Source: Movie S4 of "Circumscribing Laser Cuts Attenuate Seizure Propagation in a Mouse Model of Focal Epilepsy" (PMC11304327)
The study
The authors use tightly focused femtosecond infrared laser pulses to make thin cuts inside the cortex of living mice through a craniotomy. The usual cut is an open cylinder, 1 mm wide, from 550 to 70 µm below the surface, around a seizure focus. They test its effects on seizures, tissue and skilled reaching for food pellets.

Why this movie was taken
It shows how the cut was made for the "severing ablation" group of the reaching test, in which the bottom of the cylinder is also cut so that vertical connections are severed. Two-photon imaging, shown in grey; blood vessels are labelled with Texas Red dextran. The layer is cut at 500 µm depth by panning the laser back and forth. The opening title card says 50 µm between lines, the written legend 25 µm; the card's "750-mm" diameter is presumably 750 µm. Mouse genotype, frame interval and scale are not given; it is unsure whether the cylinder wall being cut is also shown.

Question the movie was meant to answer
What do the labelled vessels and surrounding tissue look like as the laser is scanned across this layer?

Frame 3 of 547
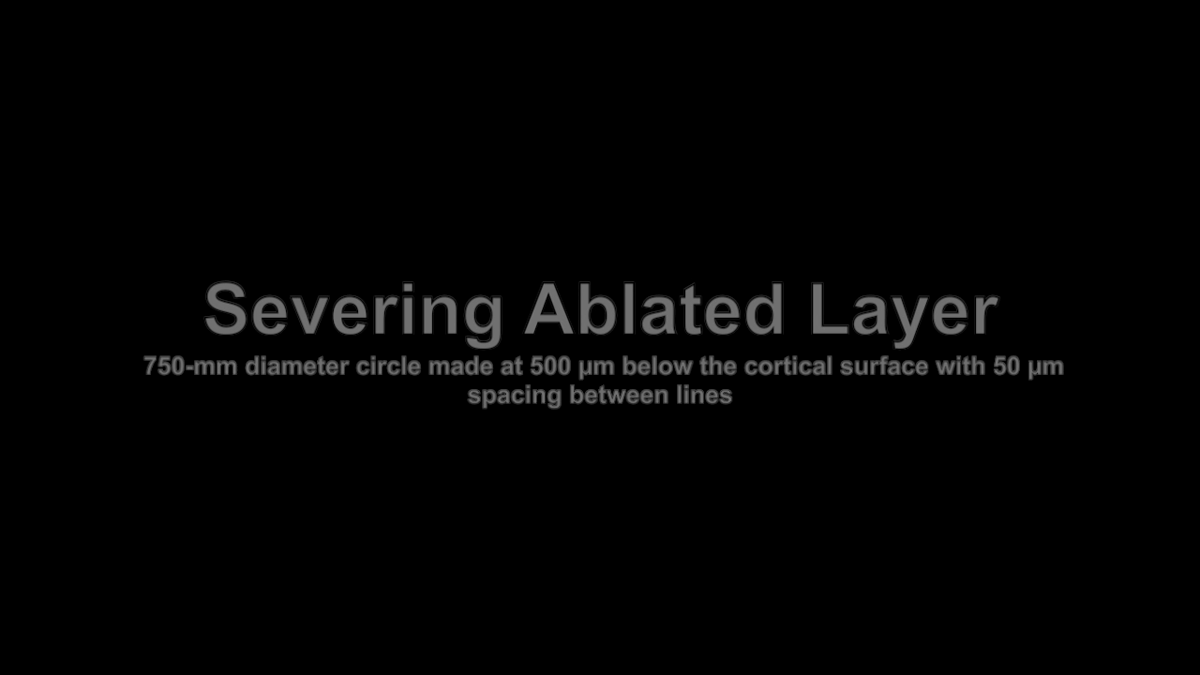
The system is the cortex of a living mouse, a layered sheet whose neurons are wired both sideways and vertically. About 500 µm down, near the layer 4/5 border or in upper layer 5 depending on the area, the vertical wiring includes layer 5 apical dendrites reaching toward the surface, layer 2/3 axons descending to deep output neurons, and thalamic axons rising from below. Penetrating arterioles, ascending venules and a dense capillary bed feed this tissue. Texas Red dextran fills the plasma, and an intact blood-brain barrier keeps it inside the lumen, so vessels should stand out against unlabelled neurons and glia. Dye escaping into the tissue would report a torn vessel wall, while dye lost from a segment could mean blocked or diverted flow.

The experiment will sweep a femtosecond focus across one plane. Elsewhere, such pulses disrupt tissue only where intensity at the focus is high enough to ionise it, often with brief cavitation bubbles. Closely spaced lines should cut vertical fibres crossing the plane, though the neurites themselves carry no label here.

The tissue's state cannot yet be judged: this frame is only the title card, naming the severing layer and its 500 µm depth, with no vessels or cut visible.

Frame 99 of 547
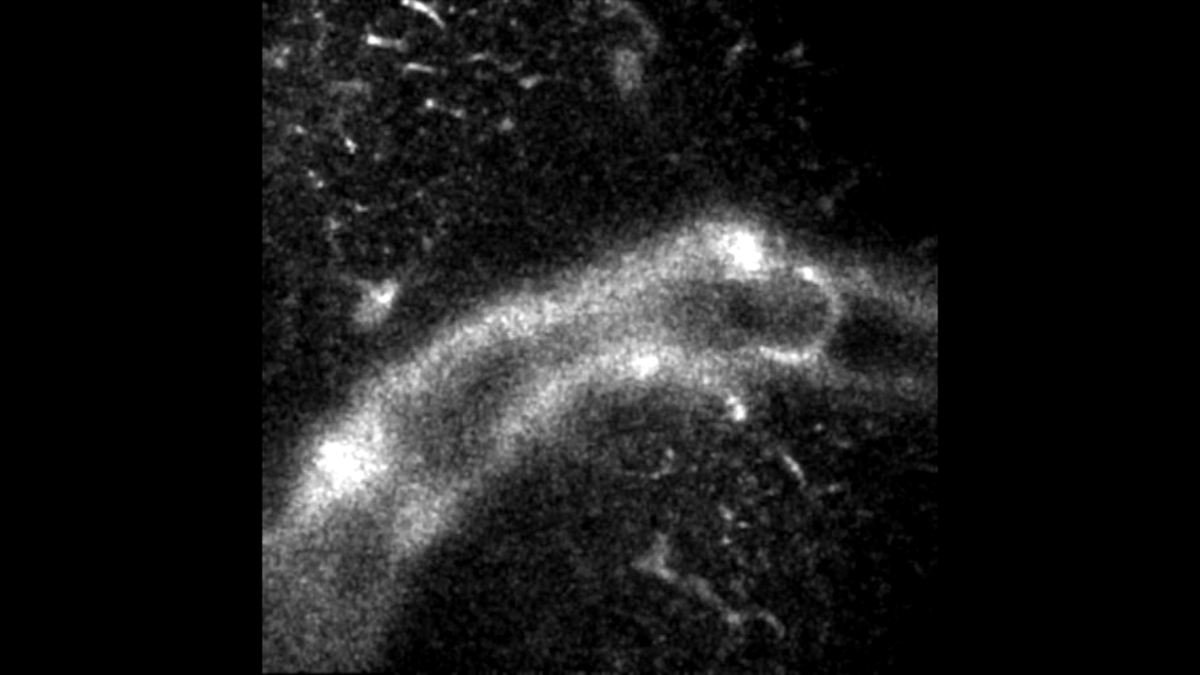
The cortex already looks wounded in this first tissue view. A broad curved band probably marks part of a laser cut, with leaked plasma dye spread along it. Its diffuse bright flanks enclose a darker core, whereas an intact dextran-filled vessel should be brightest inside its lumen. The laser has probably ruptured capillaries crossing its path, letting Texas Red dextran into the disrupted tissue, and the brightest patches may be places where larger or more leaky vessels were opened.

The rounded, sharp-rimmed dark pocket inside the band is probably a gas bubble left by ablation, pushing dyed fluid to its edge, though a fluid-filled void is possible. Outside the band, short capillary segments still hold dye on both sides, which argues against widespread leakage; one frame cannot show whether blood flows in them.

The curve fits the circular cylinder wall or the rim of the severing disc better than a straight scan line. The cutting itself has not been seen, and a large vessel with a dark core cannot be fully excluded.

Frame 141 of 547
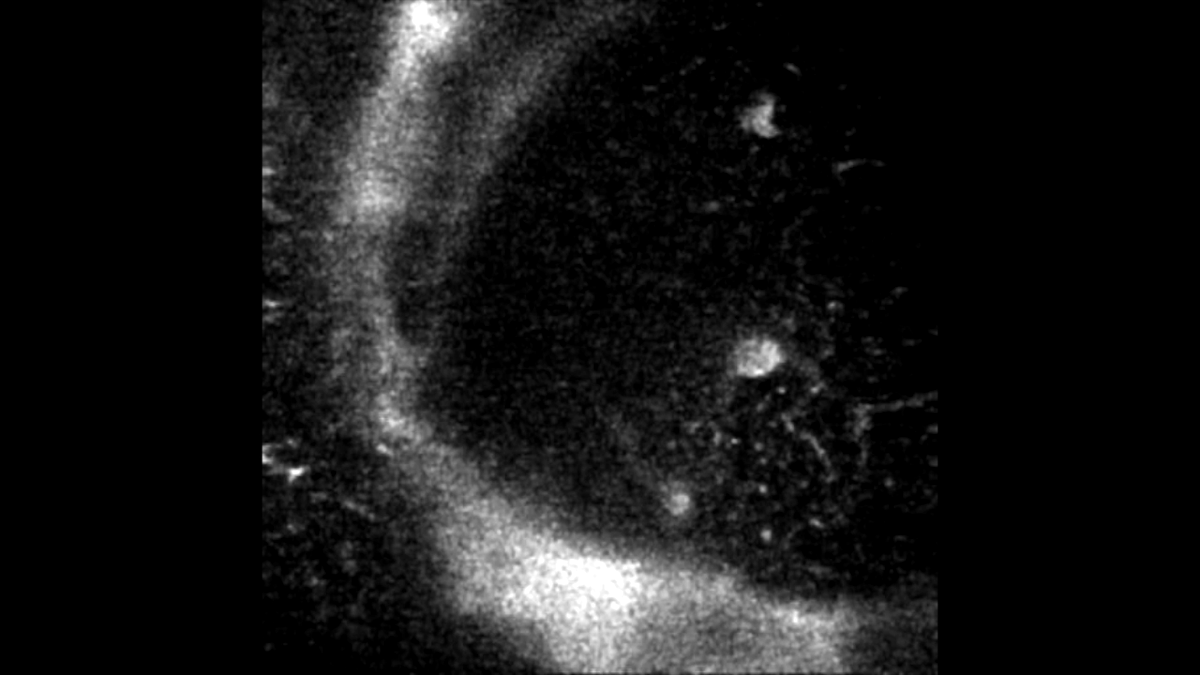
The cut forms a curved wall around a core of cortex. The tissue itself hardly changes: the dye band and bubble-like pocket hold their shape at first, then the field moves along the same wound, bringing more of it into view. The leaked dextran continues around a broad arc and widens into a bright pool farther along, where the laser may have opened a larger vessel or more plasma collected. This strengthens the reading of a previously cut cylinder wall and makes a single large vessel unlikely.

Inside the arc, compact round profiles still contain dye and probably represent penetrating arterioles or venules seen end-on, with fine capillaries nearby. The core therefore still contains plasma-filled vessels, though flow cannot be judged. A strip just inside the wall shows almost no capillaries, perhaps because cutting interrupted their supply; shading by a vessel above could look the same. No straight severing lines are visible across the core yet.

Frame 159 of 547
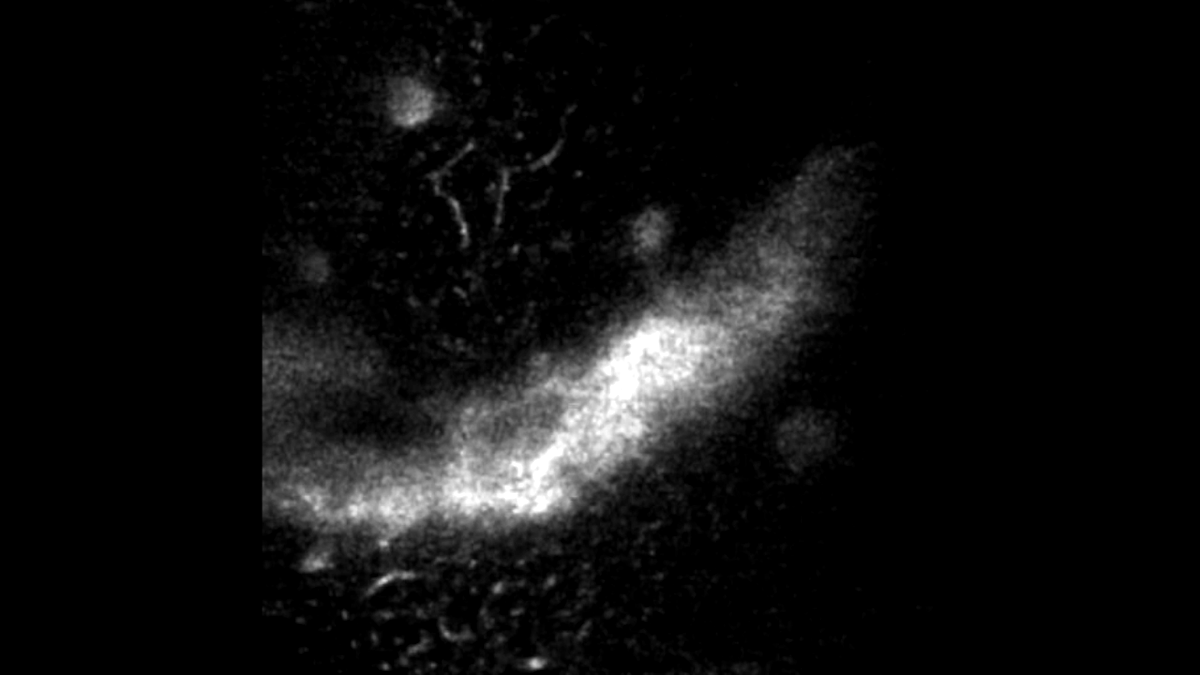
The wound continues as a curved wall around the core, and the cortex beside it keeps a plasma-filled microvascular network. As the view travels, the wall always passes through one fixed point of it, the same point that stays on the wall in this study's film of a cylinder being cut. The laser focus probably sits there, so this circuit may be a lap of the wall cut itself rather than a survey. Dye-soaked wall already lies ahead of that point, so it is not the first cut, and the movie cannot show whether the laser is on. Inside the ring, the same round vessel and forked capillaries keep their arrangement, with no severing line visible.

Capillaries lie fairly close to both sides of the wall here, and a round, probably penetrating vessel lies close to its inner edge. This makes the capillary-poor strip noted earlier a local feature and weakens the idea that cutting alone starves the whole inner margin.

Leaked dextran remains concentrated in the band, suggesting that it fills the disrupted track more readily than intact neuropil. Softer dark pockets persist within it, probably bubbles, clot or undyed tissue. The wall fades where nearby tissue also dims, so poorer optical access may explain this better than the cut ending.

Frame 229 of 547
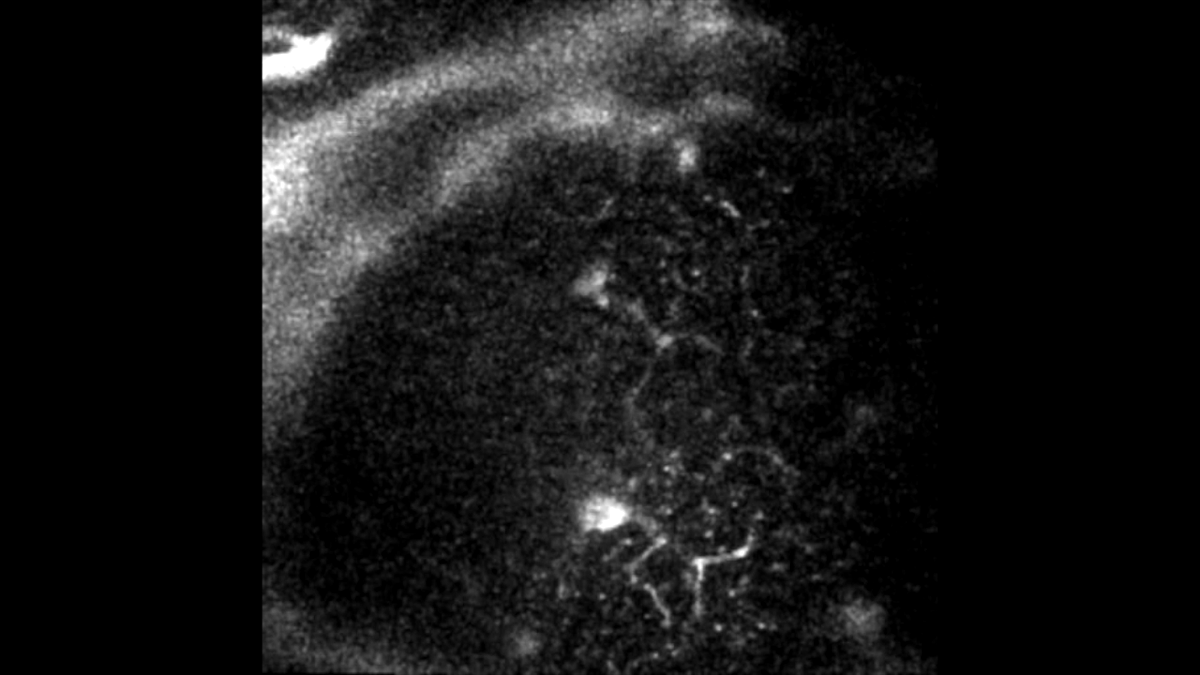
The cylinder cut encloses a core that still holds plasma-filled vessels, though very unevenly. The view completes its circuit, returning to the wall segment seen first, and then leaves the wall for the core, where the forked capillaries and round vessel reappear in the same arrangement. This part of the core's microvasculature therefore stayed in place, with no severing line or leakage visible inside the ring.

The wall segment seen first has changed: its pocket has lost the sharp bright rim, and leaked dextran now forms two rails around elongated dark pockets. The same small vessel still lies just inside it, so this is the same tissue. The circuit may have been a cutting lap that reopened the slit and merged the pockets, although a small shift in focal depth could also hide the rim. The dark interiors could hold gas, undyed fluid or red cells; red cells escaping from a laser-ruptured arteriole look like dark patches within leaked dextran (PMC3197572). Capillaries just outside still carry dye, so the dye-marked damage remains near the track.

Within the core, capillaries are plentiful on one side but nearly absent across a broad zone toward the wall. The capillary-poor strip I called local may belong to this larger area. Lost perfusion could explain it, but shading by an overlying vessel or leaked blood could too, so ischaemia is unproven.

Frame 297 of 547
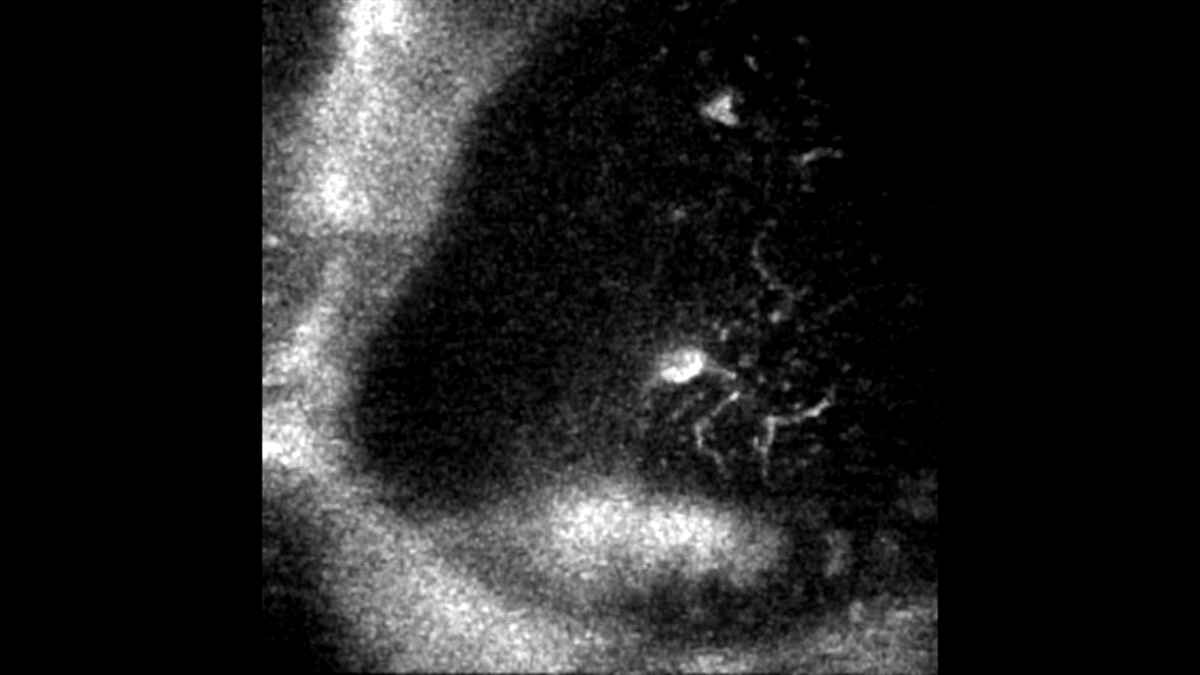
The severing cut has begun, and the core is leaking plasma on its inner side: a new, elongated patch of Texas Red dextran has appeared between the familiar forked capillaries and the cylinder wall. After leaving the ring, the view crossed to the lower edge of the core and began sweeping back and forth, stepping inward by a similar distance each time, as the layer cut is described. The first sweeps ran within or beside the existing wall, where new damage would be hard to see. The patch appears only when a sweep reaches open cortex, on the line traced by the view point that had followed the wall, which favours a laser pass over blood spreading inward from the wall.

This cortex was dark earlier, apart from a small round vessel. The patch starts faint, brightens, and now covers that vessel's former position; a second round vessel near the wall becomes a faint smear. The pass probably opened these vessels and let dye into the disrupted tissue, although the focus itself is not visible.

The larger round vessel and its forked capillaries still hold dye a short distance away, so the dye-marked damage remains local. Vertical axons and dendrites crossing the patch may be cut, but they carry no label.

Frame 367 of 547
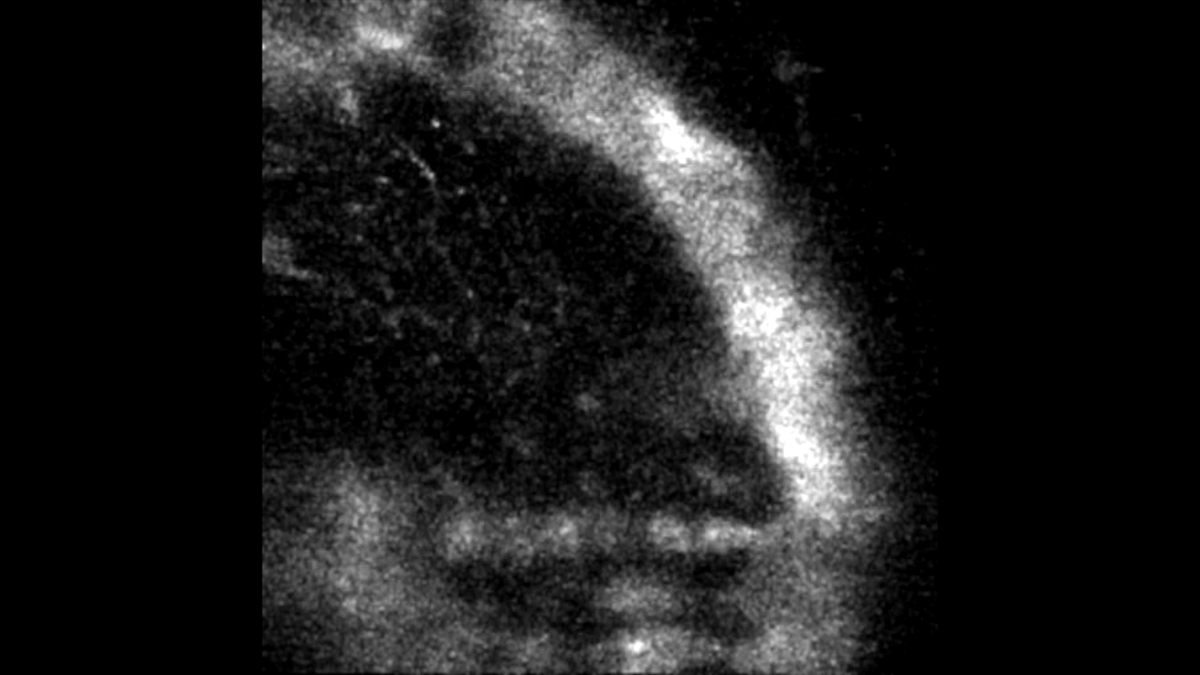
The severing cut is advancing into the core, and its track is now visible: leaked plasma forms roughly parallel, beaded lines that reach the cylinder wall on the far side. This strongly favours laser passes over blood simply spreading inward from the wall. Each bead is probably dye released where the focus opened a capillary, and the dark stretches between may be bubbles or tissue with few vessels.

The dye patch has also grown toward the core centre. It now covers the cortex around the larger round vessel that still looked intact before, and its forked capillaries are no longer distinguishable, probably cut or masked by leaked dye. Capillaries ahead of the front keep their dye, so leakage largely follows the cut.

Below the leading line, the wall looks dimmer than above it, perhaps from bubbles scattering light, bleaching or displaced dye. The wall's brief wavy outline is motion during scanning, not buckling tissue. Vertical neurites crossing these lines are probably severed, though unseen.

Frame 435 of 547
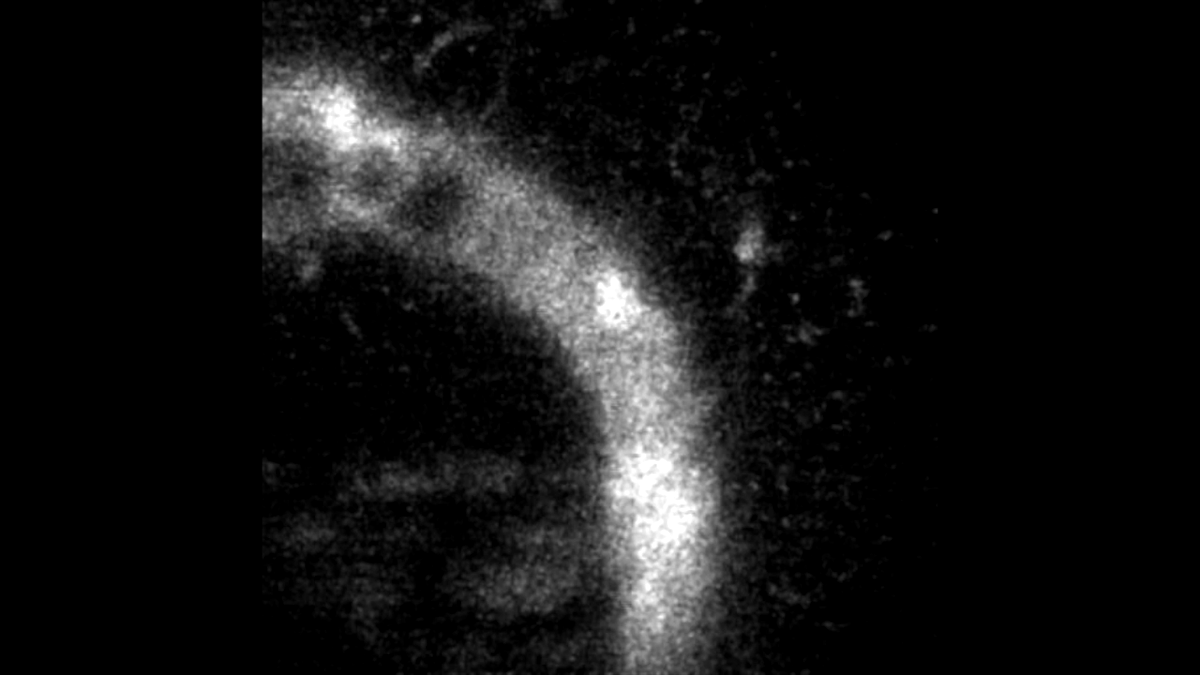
The severing front has moved further across the core, leaving a narrowing strip of uncut cortex before the wall segment that holds the dark pockets. The view sweeps back and forth, stepping inward by nearly the same distance each time, roughly one-twelfth of the core's width. New parallel streaks of leaked dextran appear at about that spacing ahead of the old beaded line, so each streak probably marks one laser pass. The pockets' arrangement barely changes. A small vessel just inside the wall and the triangular vessel nearer the front still hold dye, though the front closes on them.

The newest streaks are faint, especially near the wall, where capillaries looked sparse; less dye probably escapes because fewer perfused vessels are opened, so a faint streak need not mean a weaker cut. The cortex outside the ring keeps its dye-filled capillaries and shows no streaks, suggesting that cutting stops near the wall.

The wall stays bright beside the new lines, so the dimming noted earlier does not follow each pass and looks more like a local effect. Severing of vertical neurites remains inferred.

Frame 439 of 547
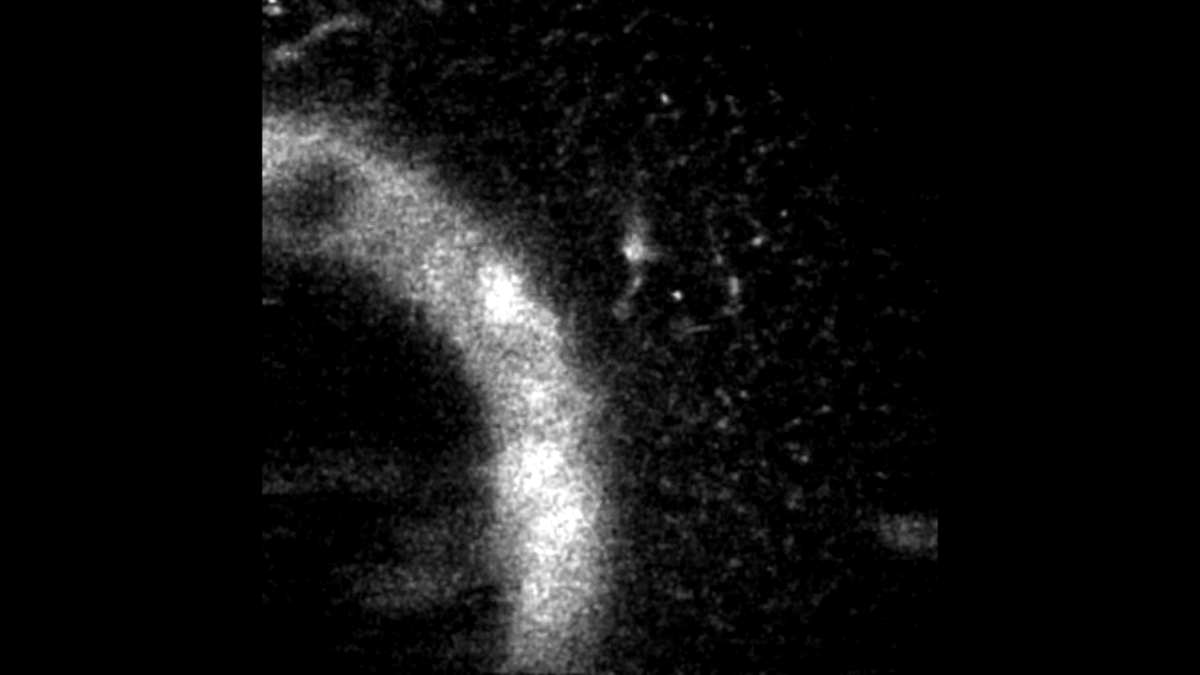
The severing front does not visibly advance here: the view has moved outward across the wall, and the same faint streaks stay at the same distance from the wall's bright patches, with no new line ahead of them. The wall keeps its width and bright patches, so leaked plasma is not visibly spreading outward over this short interval.

Outside the ring, the small branching vessel keeps both its dye and its shape, and more fine dye-filled points, probably capillary cross-sections, show up around it as this cortex moves toward the better-imaged middle of the field. That supports the earlier reading that the damage stays close to the cut, although retained dye does not prove flow.

The soft patch of dye farther out is an older landmark: a round vessel lay at the same distance and direction from the branching vessel during the first circuit, before severing, and again in an earlier sweep. It is therefore probably a penetrating vessel returning to view, and no leakage from an overshooting pass needs to be invoked.

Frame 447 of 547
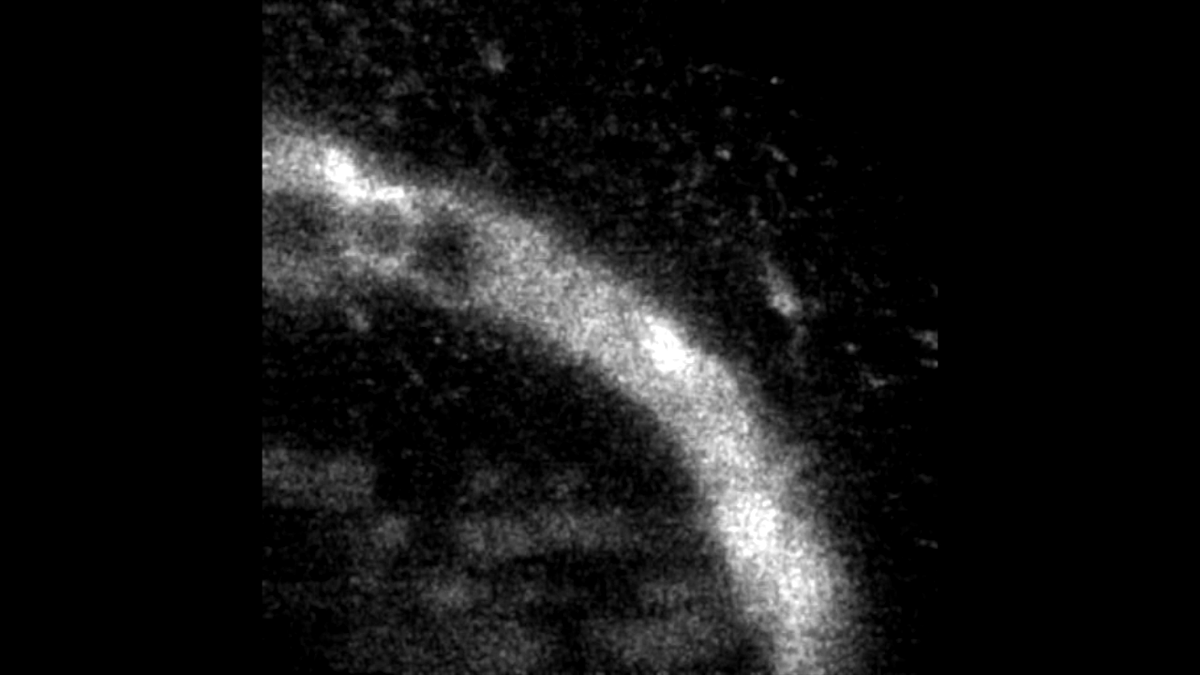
The severing cut has now opened the largest vessel left ahead of it. As the view swings back inward, a dense patch of leaked dextran lies closer to the dark pockets than any earlier streak, at the site of the triangular vessel that had been a landmark since the first view. That vessel still held dye when last seen shortly before, so its wall probably failed in this short interval. A larger, probably penetrating vessel can release more plasma than a capillary, which would explain why this patch is broader than the streaks.

Faint patches along the same line, toward the side wall, probably belong to the same pass, though they are weak. The clearest parallel streak just behind is an older track returning, because it keeps its distance from the wall's bright patches. Breaks in these streaks probably reflect where the focus did or did not meet a perfused capillary, so gaps need not be uncut tissue.

The pockets keep their dark interiors and bright margins, so they have not filled with dyed plasma. Outside the wall, the small branching vessel still holds dye; its brief stretching and the wall's kink are scanning-motion distortions.

